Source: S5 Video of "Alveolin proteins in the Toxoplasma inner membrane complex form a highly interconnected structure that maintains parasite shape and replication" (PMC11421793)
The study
The authors knock out IMC6, an alveolin protein of the cytoskeletal network beneath the inner membrane complex of the parasite Toxoplasma gondii, and examine parasite shape, movement, invasion and replication, and what IMC6 binds.

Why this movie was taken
It is one of several close-up views from the 3D motility assay; other videos show wild-type and complemented parasites. Extracellular Δimc6 (IMC6 knockout) parasites, released from host cells by syringe, are embedded in a Matrigel-based gel in a flow chamber. Single greyscale panel, apparently the brightfield imaging described in the methods (60x objective); no fluorescent marker is shown. The methods give stacks of 21 planes, 1 µm apart, 40 ms per plane; whether each frame is one plane or a projection is not stated. The printed clock runs from 0:00 to about 1:40 (120 frames, about 0.84 s apart). Scale bar 10 µm.

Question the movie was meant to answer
Do parasites lacking IMC6 move through a 3D gel, and if so, what path does a parasite follow?

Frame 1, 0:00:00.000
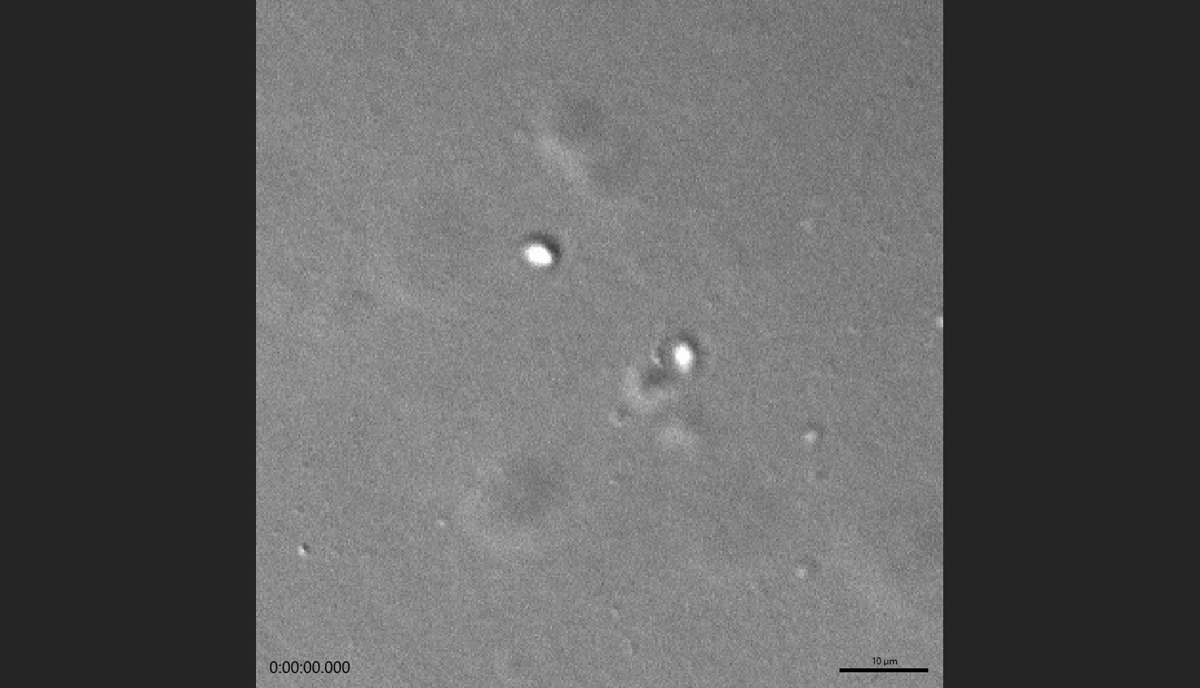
Toxoplasma tachyzoites are crescent-shaped cells that glide without cilia or crawling protrusions. From other work, myosin A, anchored in the inner membrane complex just under the plasma membrane, drives actin filaments rearward; these are coupled to secreted adhesins gripping the surroundings, so the parasite is pushed forward. Beneath that complex, a meshwork of alveolins, normally including IMC6, and a basket of spiral subpellicular microtubules stiffen the cell and hold its curve. In 3D gels, wild-type tachyzoites typically follow corkscrew paths, so the knockout asks whether an altered skeleton still lets the motor produce thrust, and whether the path stays helical.

At time zero two compact, strongly refractile bodies, roughly 3–4 µm across, lie in the gel, probably Δimc6 parasites. Neither shows a clear crescent; that could reflect rounding without IMC6, but a normal parasite seen end-on or slightly out of focus could look similar. Beside the more central one, a faint curved profile may be a second, defocused parasite or another part of the same cell, and the broader blurs elsewhere are probably parasites at other depths. Contrast comes only from refraction, so neither the motor nor the alveolin mesh is visible, and a single frame cannot show which cells are motile.

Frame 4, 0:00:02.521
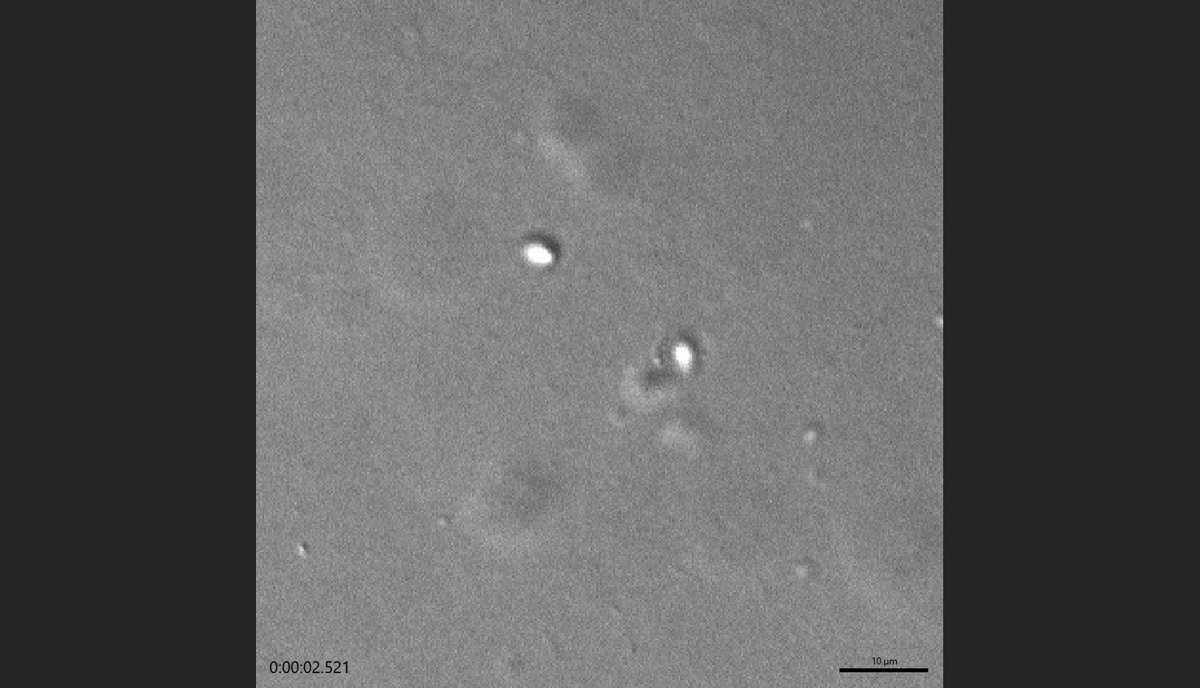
Neither presumed Δimc6 parasite glides in these 2.5 seconds. Both bright bodies keep their position, outline and orientation, and the faint curved profile beside the more central one stays in place too. In Matrigel, moving wild-type tachyzoites average about 0.6 µm/s with bursts near 2 µm/s (PMC3906025), so sustained gliding should already have shown as a shift of a micrometre or more. Their unchanged focus also gives no hint of travel in depth, and nothing suggests rolling about the long axis, which would be expected in a corkscrew path.

The lack of drift suggests that the gel holds the cells, so later displacement would more likely reflect active thrust. Stillness this brief says little about IMC6: tachyzoites normally start and stop, probably as calcium signalling turns adhesin secretion and the actin–myosin motor on and off. A resting cell, a dead cell and one unable to move would look alike here.

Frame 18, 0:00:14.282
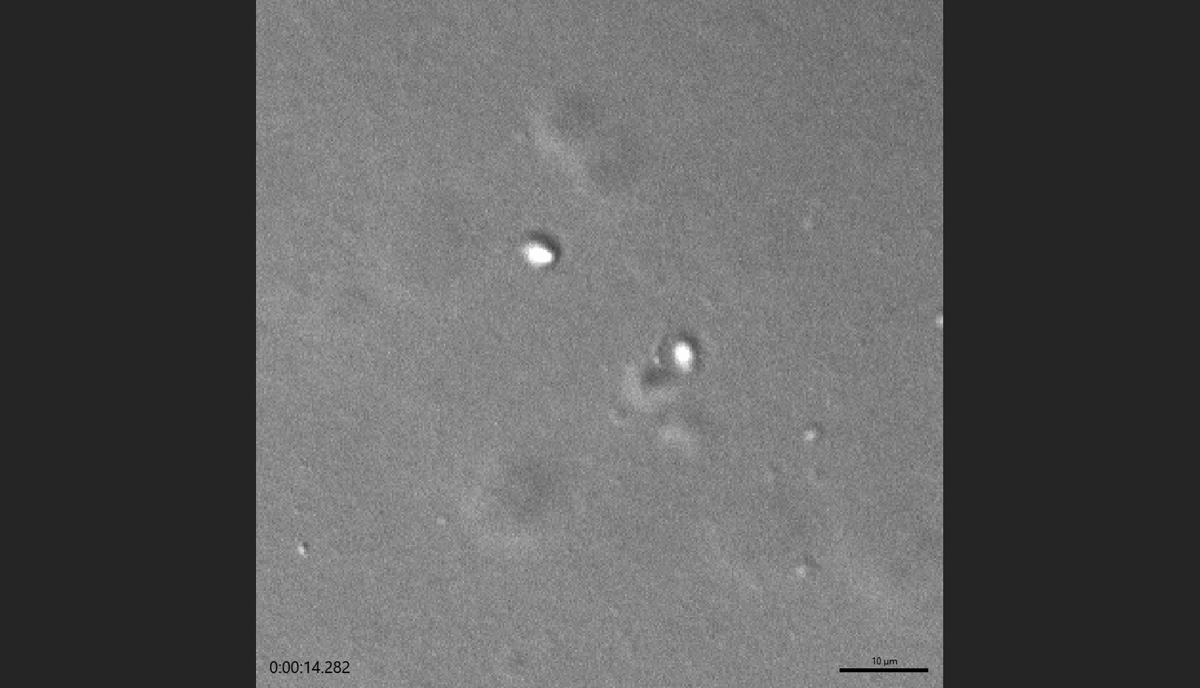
Neither presumed Δimc6 parasite has begun to glide after 14 seconds in the gel. Both bright bodies keep their place, tilt and focus, and the curved profile beside the more central one is still attached to the same spot, so there is no net thrust, no rolling and no sign of bending or twitching. At the roughly 0.6 µm/s that moving wild-type tachyzoites average in Matrigel (PMC3906025), 12 seconds of gliding would have carried a cell about one body length.

This makes a brief pause between steps less likely. The cells are probably in a longer rest, with the motor off or its adhesins not engaged, or they are dead. The knockout need not be the cause: in one wild-type study only about a third of parasites moved a body length within five minutes (PMC9839348). Some very faint, broad shading far out of focus shifts slightly, perhaps from parasites moving at other depths, but it is too weak to follow as a path.

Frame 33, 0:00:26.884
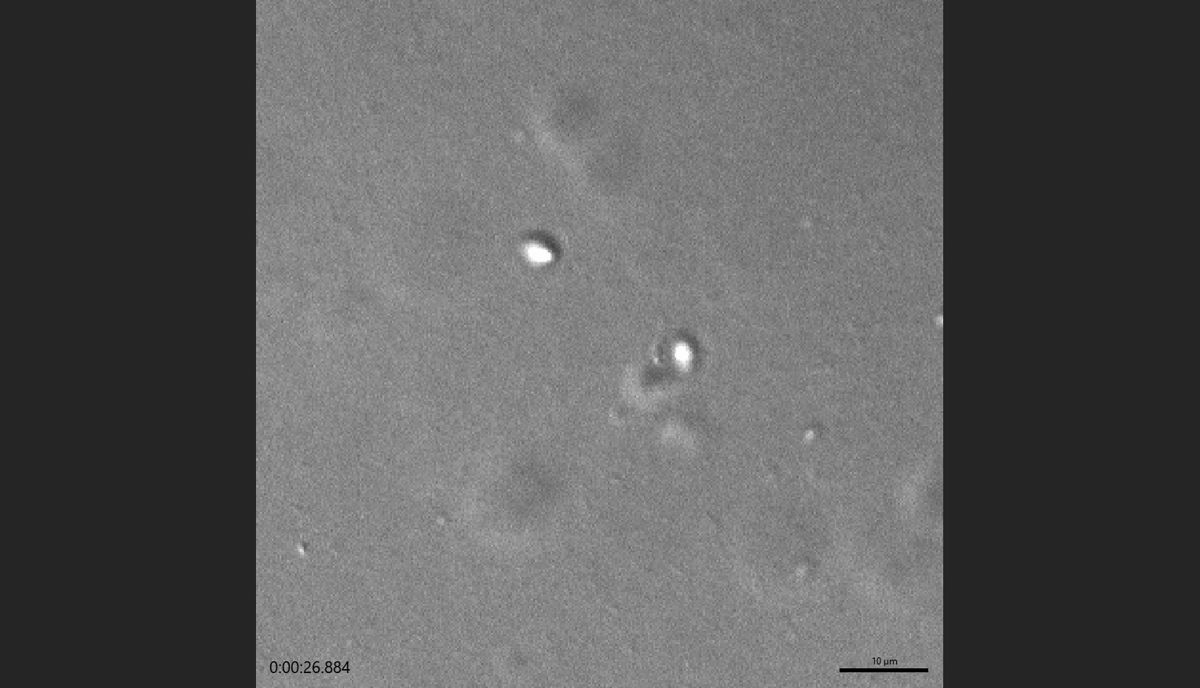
A third object, probably an Δimc6 parasite well out of the focal plane, seems to be on the move. A broad, faint curved shadow, absent at 14 seconds, appears at the margin of the field by about 18 seconds. It then shifts a few micrometres further in and along the edge, becoming clearest near 25 seconds. The shift is gradual and directional, while the in-focus bodies stay fixed, which argues against drift of the gel and fits slow gliding. If so, the motor can still produce thrust without IMC6. The shadow is too blurred to give a reliable speed or to show whether the cell rolls or follows a corkscrew, and its changing contrast may reflect movement in depth.

The two bright bodies and the curved profile beside one of them remain unchanged after nearly 27 seconds, making long-term rest, death or inability to move more likely than a brief pause.

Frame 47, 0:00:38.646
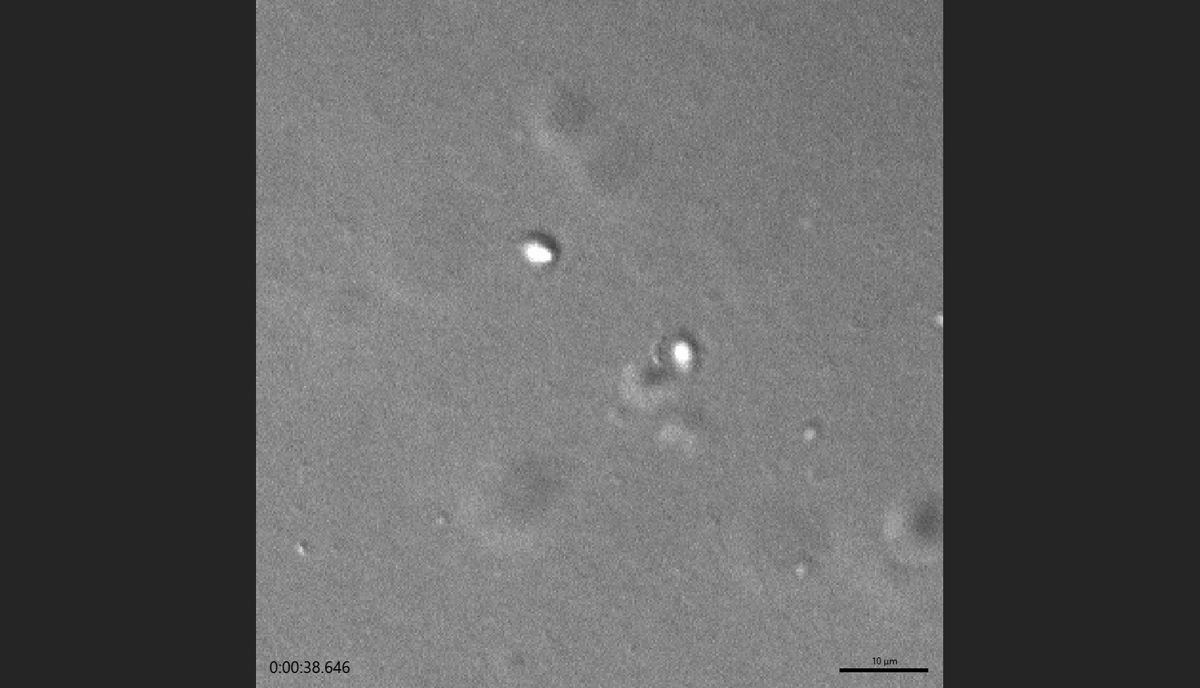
The parasite out of focus at the field's margin is probably still gliding, now partly through the depth of the gel and toward the focal plane. Its shadow tightens step by step from a broad smear into a compact, darker core with a bright flank, while it shifts only a few micrometres along and into the field. It is now more distinct than at 25 seconds, so the earlier peak was not its clearest point. The other bodies keep their position and focus, which argues against refocusing or gel drift.

This strengthens the case that the actin–myosin motor and its adhesins can still generate thrust without IMC6. Sideways shift alone, well under 1 µm/s, would underestimate speed if much of the travel is in depth. Turning toward an end-on view could also compact the shadow, and turning with changing depth would fit a corkscrew, but no full turn is visible. The two bright bodies and the curved profile remain immobile.

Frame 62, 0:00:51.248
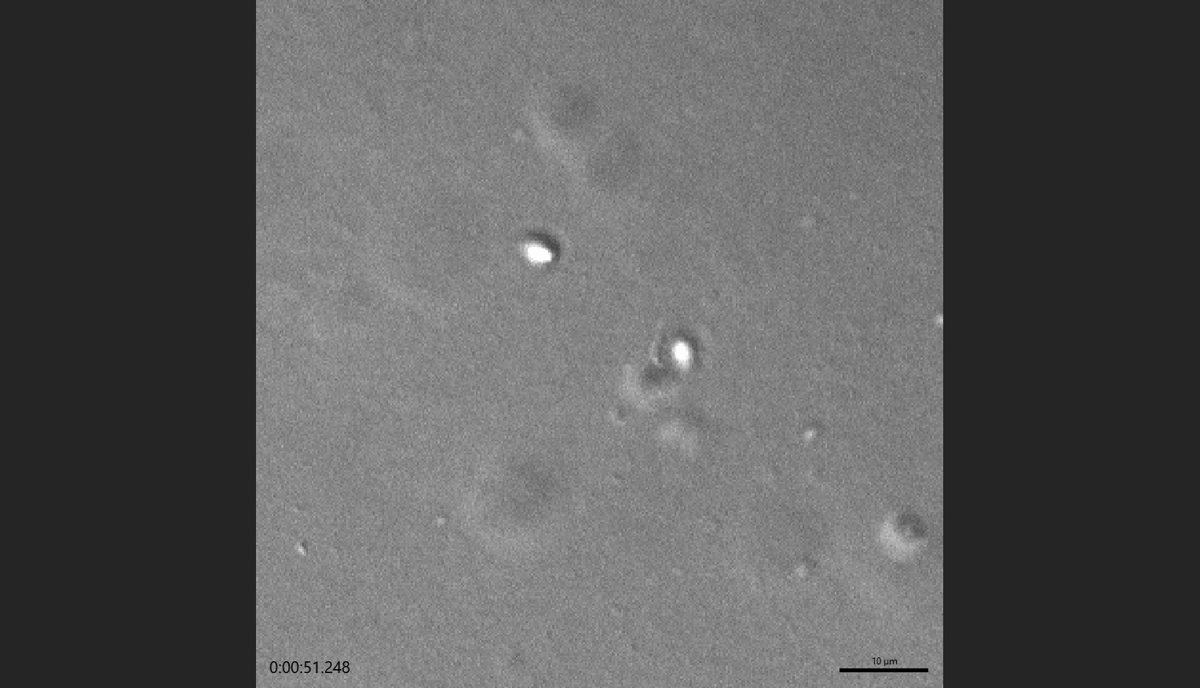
The gliding Δimc6 parasite at the field's margin keeps travelling through the gel until about 45 seconds, then nearly stops sideways. Between 40 and 45 seconds it shifts about 2 µm inward, and its broad shadow sharpens into a compact body with a bright flank. This supports motor-driven travel toward the focal plane, since the neighbouring cells stay fixed. From 45 to 51 seconds its position barely changes, but its outline tightens further into a small dark-rimmed profile with a bright crescent below.

The parasite may now be moving mainly along the viewing axis, seen nearly end-on, or it may have slowed while its body tilts. The bright flank swings partly around the dark core, which could mean turning about the long axis, as in a corkscrew, but focus changes alone can shift such contrast. A helical path without IMC6 is thus plausible, not shown. The two bright bodies and the curved profile remain immobile.

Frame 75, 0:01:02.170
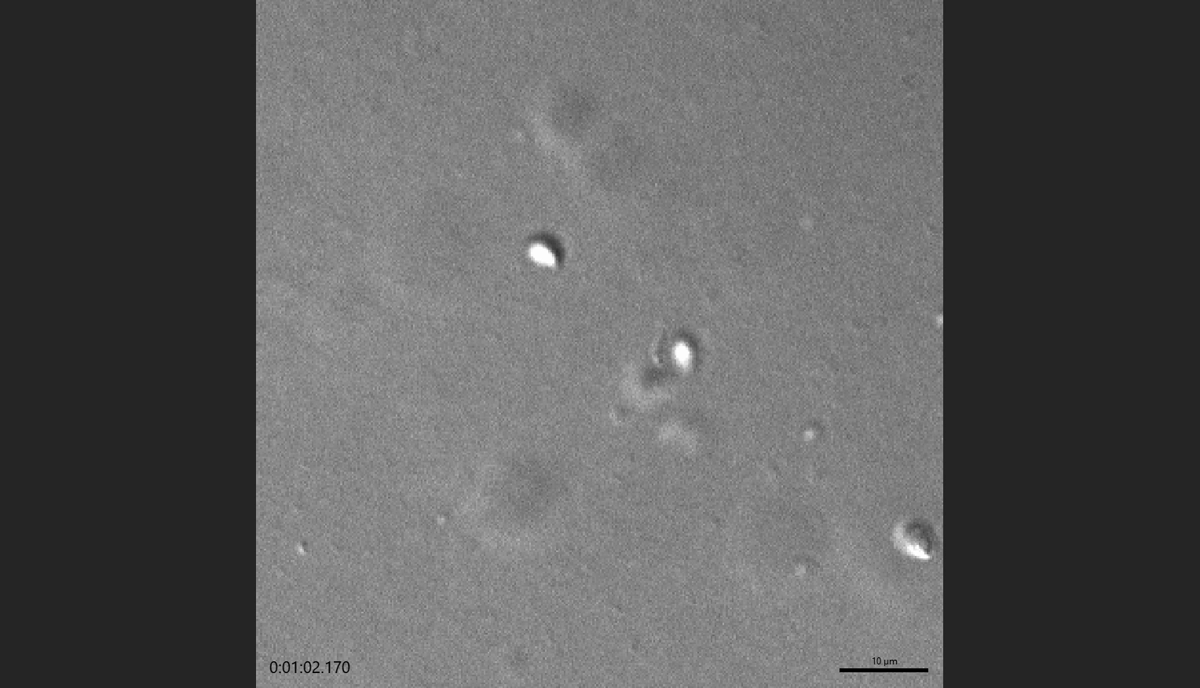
One of the two bright Δimc6 parasites is no longer fully still. From about 57–58 seconds, the one farther from the curved profile swings its axis by roughly 15° toward an oblique tilt and shifts roughly half a micrometre. Its neighbour stays fixed, so this is not gel drift. The parasite is therefore probably alive and starting to turn or roll as its motor engages, so it had been resting rather than dead or unable to move.

The parasite at the field's margin keeps moving, now back outward by about 1.5 µm in 11 seconds. A sharp bright spot appears on its lower side at about 53 seconds and lengthens into a streak, so part of the cell is entering focus or the body is tilting. Reversed sideways travel with continued change in depth fits a curving, perhaps corkscrew, path without IMC6, but no complete turn is resolved. The more central body and its curved profile remain immobile.

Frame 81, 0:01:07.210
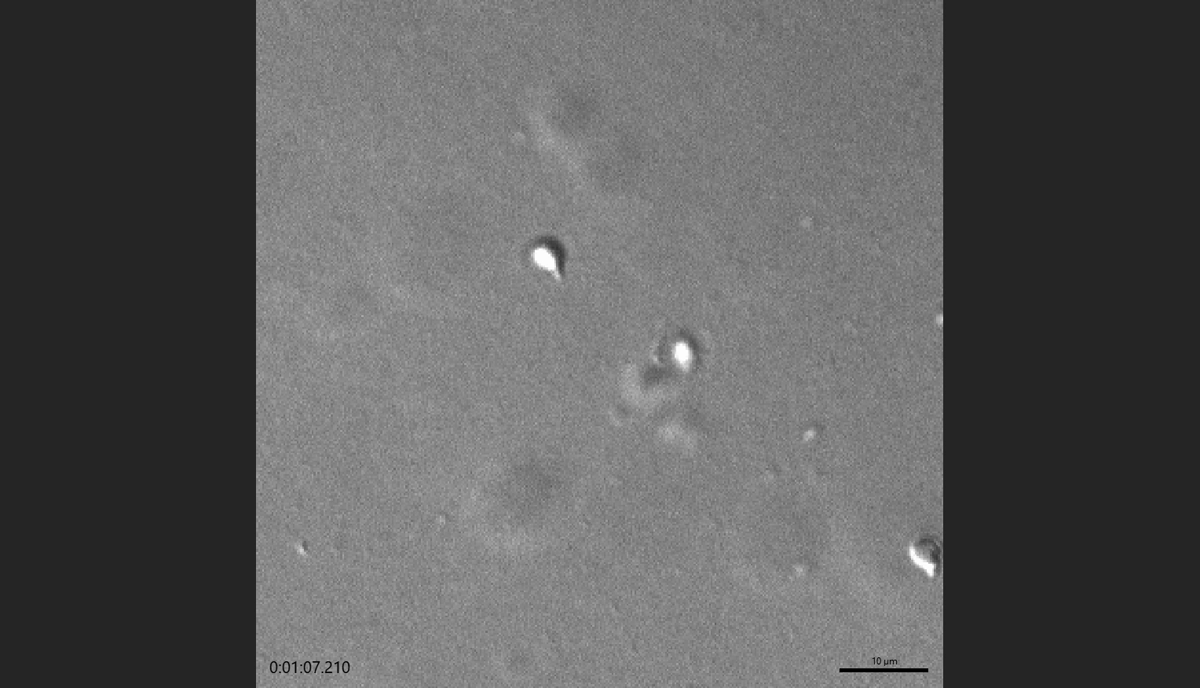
The starting Δimc6 parasite is now edging forward with a narrow end leading. From about 64 seconds a fine tip emerges from its rounded body and lengthens to about 1.5 µm, while the body itself follows by about 0.7 µm. The tip is probably the tapered apical end, which leads in gliding tachyzoites, swinging into the focal plane as the cell tilts. The sharp step from narrow tip to rounded body could also be the start of a constriction: moving wild-type parasites pinch themselves at the apical end where they attach in a ring to the matrix, then pass through that ring (PMC9839348). A tight gel pore is less likely but not excluded, and this view cannot exclude that the leading end is the rear. Either way, the earlier swing was the onset of sustained movement, not a twitch.

The parasite at the field's margin travels nearly 2 µm outward in 5 seconds, about 0.35 µm/s in the plane and faster than in the preceding interval. Its bright flank sharpens into a bent streak with a pointed leading end, suggesting a curved body gliding tip-first. Thrust without IMC6 is now better supported; a full helical turn still is not seen. The more central body and its curved profile stay still.

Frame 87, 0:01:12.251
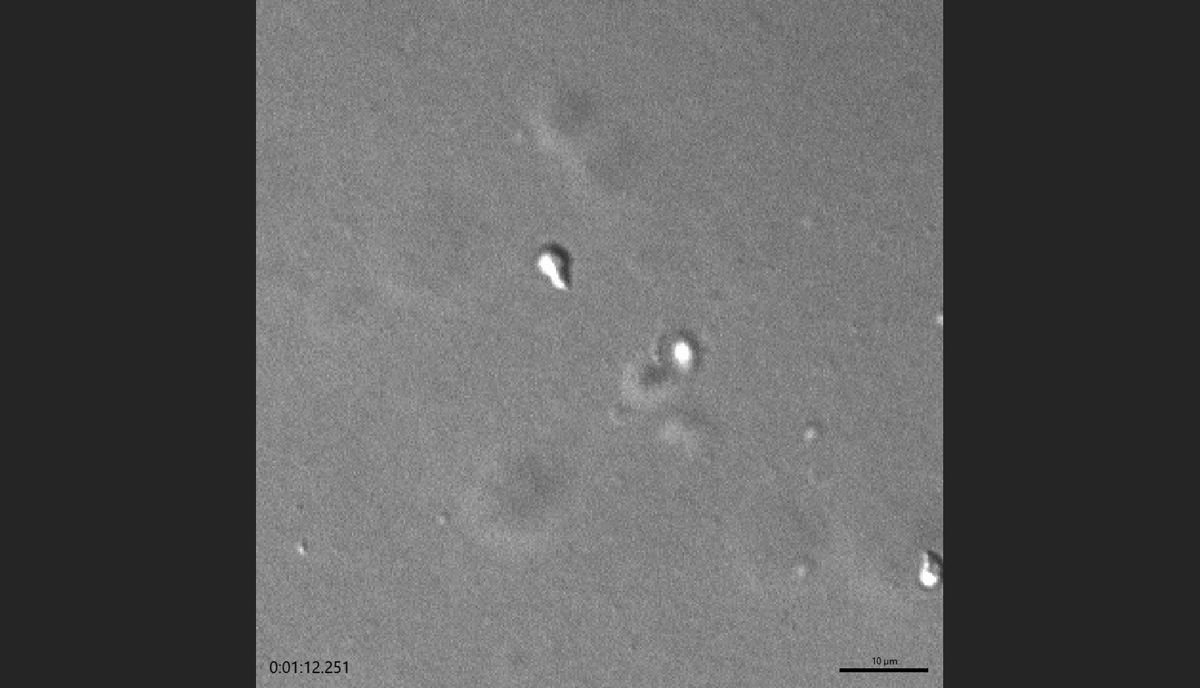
The Δimc6 parasite that started near 60 seconds is now gliding steadily, tip first, and is passing through a constriction. Its narrow end advances about 1.4 µm and its body about 1.3 µm, roughly 0.25 µm/s, so the whole cell is being carried forward and a tip merely tilting into focus is an incomplete explanation. The front thickens ahead of the narrow zone while that zone slips back along the cell, from about a quarter of the way behind the tip toward the middle, and keeps its place in the gel to within about a micrometre. That is how wild-type parasites move in Matrigel: they pull inward on a ring of attachment fixed in the matrix and draw the body through it (PMC9839348). The same grip probably works here without IMC6, although a rigid gap in the gel would look similar.

The parasite at the field's margin advances about 1.5 µm and changes aspect. Its bent bright streak straightens gradually, then in the last two seconds becomes a compact profile, brightest at the leading end. A curved cell rolling about its long axis as it glides could look like this, as could a tilt in depth, so a corkscrew remains plausible but unproven. The more central body and its curved profile stay immobile.

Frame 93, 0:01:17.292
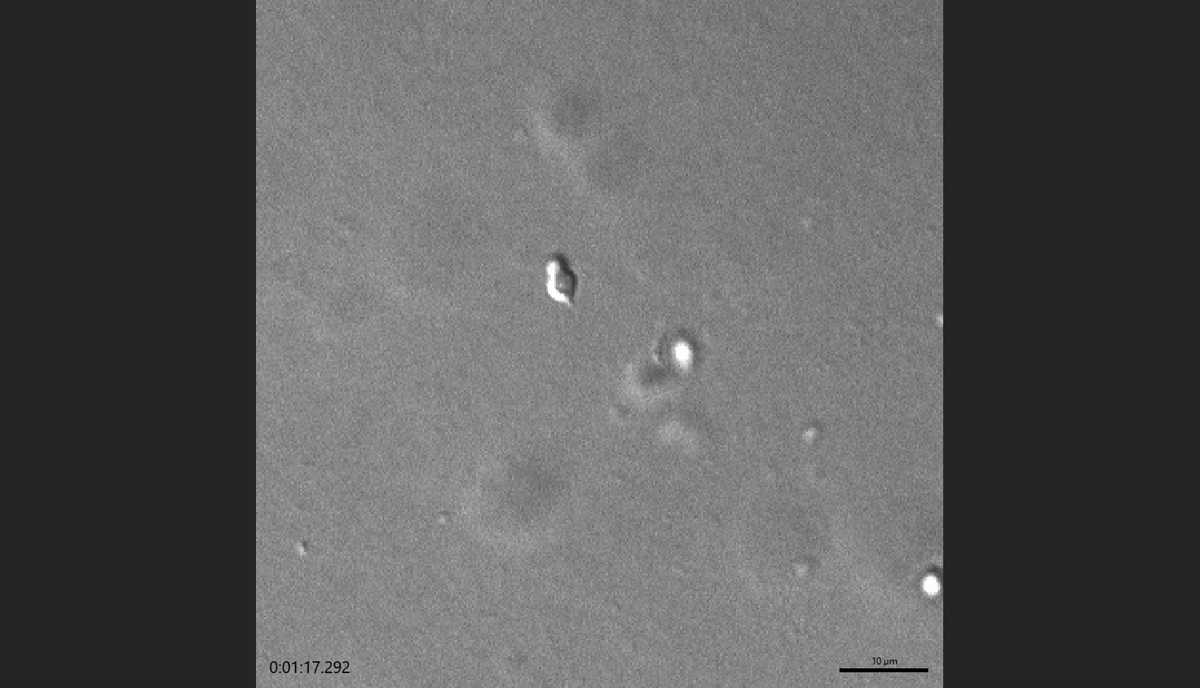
The Δimc6 parasite that started near 60 seconds draws most of its body through the constriction, then lunges. For about four seconds it creeps at roughly 0.2 µm/s, and the waist stays within about half a micrometre of one spot in the gel while the front swells ahead of it and the rear lobe shrinks behind. In the last second, with only the small rear lobe left to pass, the cell jumps about 0.8 µm, close to 1 µm/s. Wild-type parasites likewise speed up once a constriction has passed their midpoint (PMC9839348). This makes the waist more than an effect of viewing angle: the cell is probably pulling itself through a ring of attachment, although a fixed gel gap could also shape it.

The cell also sharpens into a profile about 6 µm long as more of its length enters the focal plane, and its long axis tilts about 10° away from the immobile pair. Turning while advancing suits a corkscrew, but no roll can be followed.

The parasite at the field's margin rounds into a compact bright spot within the first 2 seconds, then creeps on, covering roughly 1 µm overall. It is probably turning nearly end-on, so motion in depth may be hidden. The more central body and its curved profile remain immobile.

